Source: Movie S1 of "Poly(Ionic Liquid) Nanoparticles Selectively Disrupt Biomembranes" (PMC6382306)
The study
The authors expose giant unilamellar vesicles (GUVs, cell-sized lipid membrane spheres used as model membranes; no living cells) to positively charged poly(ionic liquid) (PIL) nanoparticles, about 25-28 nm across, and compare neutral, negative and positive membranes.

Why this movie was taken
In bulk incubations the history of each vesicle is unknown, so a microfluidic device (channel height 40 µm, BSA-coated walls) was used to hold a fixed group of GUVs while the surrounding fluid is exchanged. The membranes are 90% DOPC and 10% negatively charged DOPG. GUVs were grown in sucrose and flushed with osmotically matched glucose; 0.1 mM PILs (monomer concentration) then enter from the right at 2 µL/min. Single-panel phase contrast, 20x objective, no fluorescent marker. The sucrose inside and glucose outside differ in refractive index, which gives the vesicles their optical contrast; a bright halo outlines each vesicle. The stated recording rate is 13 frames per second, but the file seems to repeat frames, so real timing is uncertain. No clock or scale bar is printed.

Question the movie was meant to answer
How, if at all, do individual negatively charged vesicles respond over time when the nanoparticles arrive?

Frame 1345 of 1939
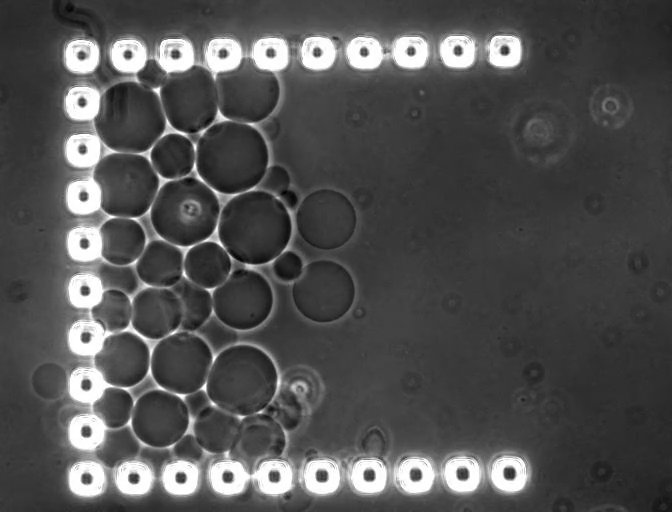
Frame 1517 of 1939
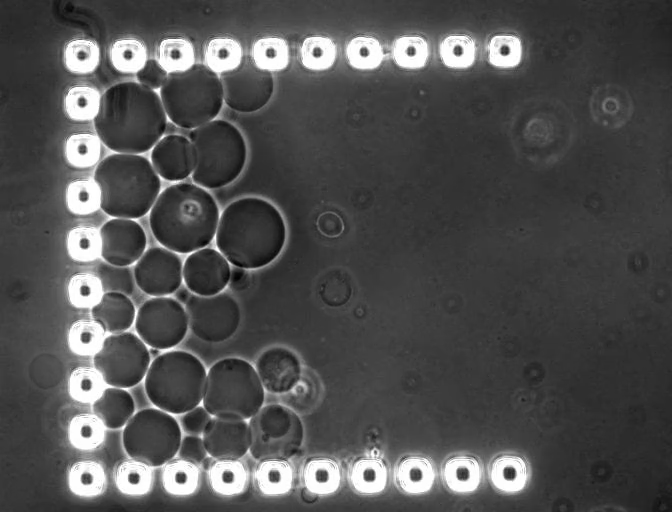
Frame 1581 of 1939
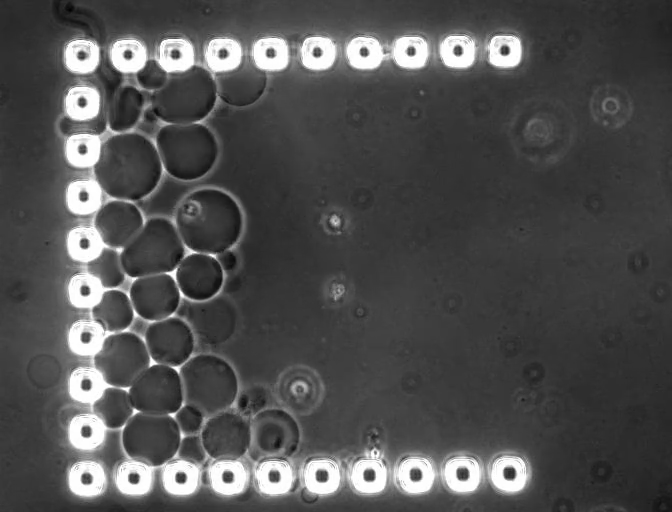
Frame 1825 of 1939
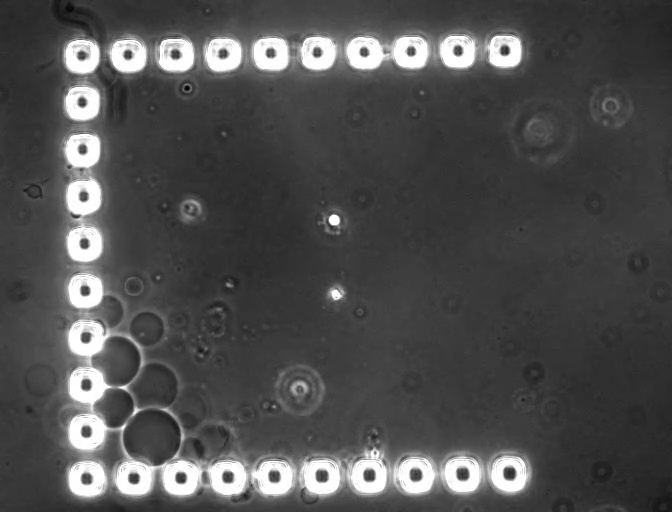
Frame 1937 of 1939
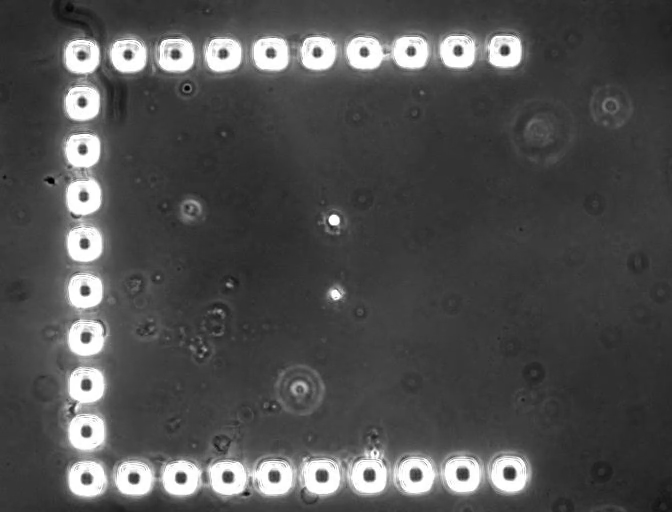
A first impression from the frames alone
Late-stage rims hold corners, as if the fluid bilayer has become a solid-like shell. Seen: after a smooth round contraction, several rims turn angular before condensing, and some do so with no neighbour or post pressing on them. Established: a free fluid bilayer has no shear elasticity and should relax sharp corners. Inference: bound PILs probably crosslink lipids into a coat that can buckle, or the rim is pinned at points on the channel surface. The angular stage would then mark a change from a fluid membrane to a gelled lipid-particle skin, a step that a detergent-like loss of lipid would not need.

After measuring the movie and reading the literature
A few collapsing vesicles turn briefly angular
As charged nanoparticles shrink model membrane bubbles, 2 of 7 measured outlines (a third is borderline) become angular for two or three seconds before collapse while 4 stay nearly round or oval, so a membrane that generally turns solid is not shown and the cause of the corners is untested.

The tests that would decide the cause, lipid diffusion, stiffness or surface contact during these seconds, cannot be done on this film, and the one shape test available did not decide. What follows separates the shape, which is seen, from its cause, which is inferred.

A lipid bilayer is a two-dimensional fluid, so an unheld corner should smooth away in well under a second. The first reader saw corners in vesicles collapsing under cationic nanoparticles and proposed a solid-like shell. In seven late outlines measured away from the posts, two turn clearly angular. The upper front remnant falls from circularity 0.997 to 0.883, and the pale vesicle ahead of the lower pack from 0.992 to 0.933. A small third is borderline at the pixel limit. Four do not turn angular: the upper remnant's neighbour is still 0.970 circular at the size where the first is 0.883, two stay round and one becomes a smooth oval. A general angular stage is therefore refuted in this sample. Two of the reader's other examples are something else: an intact vesicle squeezed between posts, and a vesicle carrying beads that make its corners.

Why do two become angular? I favour local holding or dragging, by sticking to the surface or by dense aggregates, at about 55%. Part of the slow-moving rim was already slow while the outline was smooth, but the agreement is borderline and from two vesicles. Several results weaken this reading. Lagging at a vertex is partly a matter of geometry. Corners creep inward at about half to two-thirds of the mean rate instead of standing still. The round neighbour also retracts unevenly. Another round vesicle is just as stationary as the angular one, so a fixed centre does not predict corners. The rear vesicle moves up to about 20 px with its bumps, so glass contact cannot explain it. Stiff patches in some vesicles remain possible.

The paper, read afterwards, reports adhesion to glass despite BSA, unavoidable substrate contact, lipid-particle aggregates, and lipid diffusion halved without significant immobilisation in surviving pure DOPC vesicles. Figure 2A appears to show the upper remnant but skips from round to blob. Figure S5 plots volumes from fitted circles, and Figure S3 shows irregular vesicles excluded from counts. The angular step is not described. The nearest other result opened is collapse of vesicles into sticky DNA-particle aggregates. What is left as new is small: a brief angular outline in two of seven remnants, of unknown cause.

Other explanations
1. General gelled lipid-PIL skin that buckles (first reader): about 10% as a general stage, because 4 of 7 rims do not show it. For: A becomes concave; corners last seconds; FRAP slows about two-fold. Against: counts above; no significant lipid immobilisation, though in surviving pure DOPC vesicles; A ends as a compact blob, circularity 0.92 (saturated, weak; the round neighbour's blob is less regular, about 0.6, against this argument).
2. Skin or stiff patches in only some vesicles (A, B and perhaps the small one): about 25%. Not excluded; nothing here separates it from dragging aggregates.
3. Tether or squeezing through a post gap: explains frame 1660 (about 90%).
4. Focus, halo or pixel artefact: about 5% for A and B; substantial for the small remnant below B and any rim under R about 6 px.
5. Neighbour pressure: excluded for A; for B a small remnant lies close below-left, but the sharpest corner is at the top. About 5%.

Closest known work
Nearest opened: PMC6382306 (source): same movie, with adhesion, aggregates and slowed lipids. Left as new: only the brief angular rim in 2 of 7 late remnants.
PMC8346484 (opened, passages): sticky DNA particles on DOPC GUVs; membrane embeds in aggregates, vesicle shrinks and collapses. Same route; corners not described in passages read.
PMC8188222 (opened, passages): charged GUVs collapse into tubular networks within a few hundred ms after poration. Same end; faster, electric or detergent trigger.
PMC9531538 (opened, passages): anionic magnetite deforms charged GUVs, compactness 1.00 -> 1.28 in 60 min. Same kind of measured non-round shape; opposite charge, far slower, no final collapse in passages read.
PMC4311713 (opened, passages): GUVs shrink by wrapping silica particles in fluid and gel phases; no angular rims in passages read.
PMC12550850: abstract only, not opened; weakly adhered deflated GUVs.
Searches (titles and abstracts only) gave no direct match.

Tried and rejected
First contour tracker leaked onto neighbours, replaced. Curvature-peak corner tracking jumped between vertices. Pinned-versus-shell slope test undecided. Frozen-debris correlation uninformative: empty background scores 0.83-0.97 too. Final-blob roundness saturated and inconsistent between vesicles. Footprint inside old outline: real, but predicted by both readings. Still centre as a sign of sticking: fails as a predictor, since round E is equally still.

